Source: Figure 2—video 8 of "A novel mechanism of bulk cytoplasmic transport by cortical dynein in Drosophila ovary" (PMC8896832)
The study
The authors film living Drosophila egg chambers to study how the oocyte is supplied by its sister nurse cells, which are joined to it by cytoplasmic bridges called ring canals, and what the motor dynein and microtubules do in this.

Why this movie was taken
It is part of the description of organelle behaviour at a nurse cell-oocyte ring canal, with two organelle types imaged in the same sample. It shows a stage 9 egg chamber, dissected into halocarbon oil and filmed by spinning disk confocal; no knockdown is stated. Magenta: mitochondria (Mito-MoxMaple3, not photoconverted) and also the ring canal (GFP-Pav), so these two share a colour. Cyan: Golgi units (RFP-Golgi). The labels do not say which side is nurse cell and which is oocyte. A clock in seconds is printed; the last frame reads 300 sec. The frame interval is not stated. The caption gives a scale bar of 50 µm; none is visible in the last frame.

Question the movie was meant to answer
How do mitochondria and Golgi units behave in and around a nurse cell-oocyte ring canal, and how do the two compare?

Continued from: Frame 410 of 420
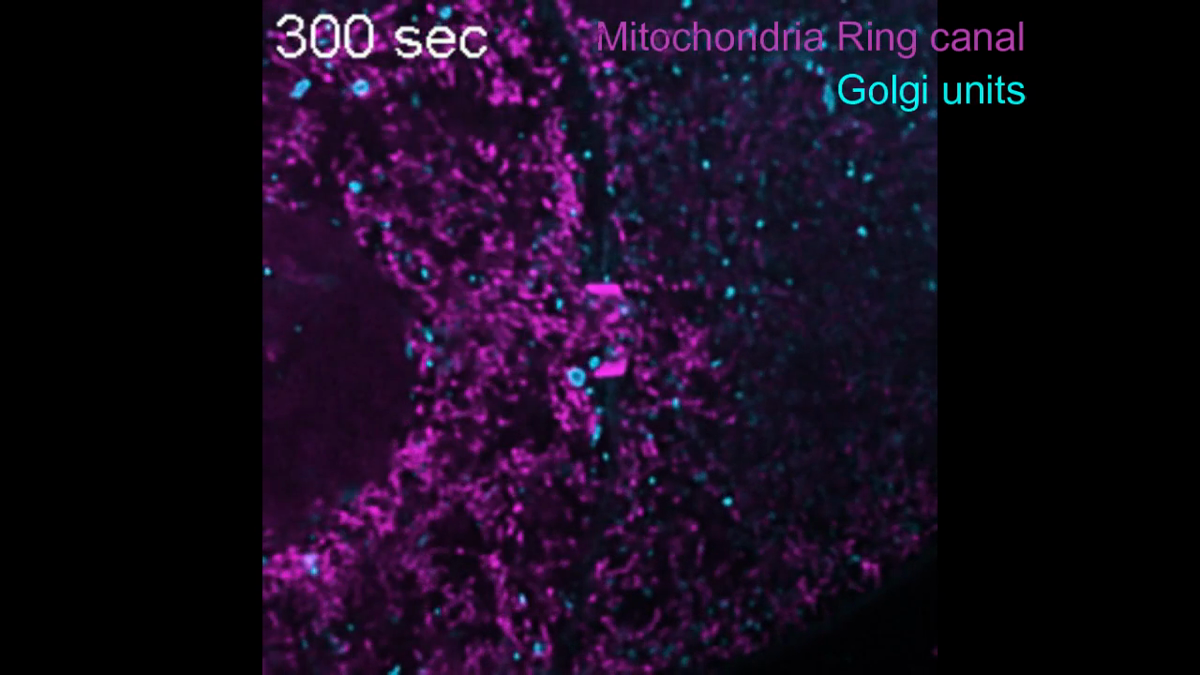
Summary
Nurse cells supply the oocyte with cytoplasm through ring canals, and other work shows this needs dynein and microtubules. Here the GFP-Pav rim, cut lengthwise, frames an opening about 6 µm wide that admits both mitochondria and Golgi units. The same 300 sec is shown four times, twice as an overview and twice close up. The canal drifts almost 4 µm and focus changes somewhat, so motion was measured against the rim.

Mitochondria in the lumen move oocyte-ward at about 0.06 µm/sec on average, while those off the canal's axis make almost no net headway. One clump can be followed from mid-canal at about 120 sec to 5 µm beyond it at 245 sec. Small Golgi units pass mid-canal at 30–45 sec and 245–275 sec, at about 0.13–0.14 µm/sec, fading near the oocyte end. A mitochondria-poor pocket carrying a Golgi unit goes in at about 115 sec and reaches the oocyte end by 145–150 sec. The lumen thins at 220–270 sec and refills, so flow may vary. A large hollow Golgi unit beside the rim stays throughout.

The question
The movie largely answers this. Both organelles move through the canal together toward the oocyte, at similar though not identical speeds; the Golgi units timed were near the middle, while the mitochondrial figure averages the whole opening. The shared transit of an empty pocket, a Golgi unit and mitochondria favours flowing cytoplasm over separate hauling. They differ in that some Golgi units stay fixed while mitochondria around them rearrange, and one Golgi unit made a much faster run. No Golgi unit was followed deep into the oocyte. There is no perturbation here, so dynein's role is untested. In the authors' companion film of mitochondria, contents of the canal change within 15 sec in control but hardly over two minutes in the dynein knockdown, so dynein is needed for such movement, directly or indirectly.

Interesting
1. The hollow Golgi unit holds beside the rim while others pass. It may be tethered to rim actin or the cortex, or lie in slack flow. I am confident it stays, unsure why. Inert tracer beads would reveal slack flow, and mild actin depolymerisation would test tethering.

2. One Golgi unit runs nearly 8 µm in 15 sec (270–285 sec), peaking near 0.7 µm/sec, then stops at the rim, while nearby mitochondria move about 0.03 µm/sec. A motor carrying that unit is the simplest guess, but a narrow jet or a fast-moving microtubule could do it. I am confident of the run, unsure of the cause. Faster imaging with labelled microtubules would decide.

3. Oocyte mitochondria look much dimmer than nurse-cell ones, although Golgi units there are numerous and sharp. The canal might deliver the two in different proportions, or depth and reporter level may mislead. Confidence is low to moderate. Photoconverting nurse-cell mitochondria and counting arrivals, with depth-corrected imaging or electron microscopy, would test this.

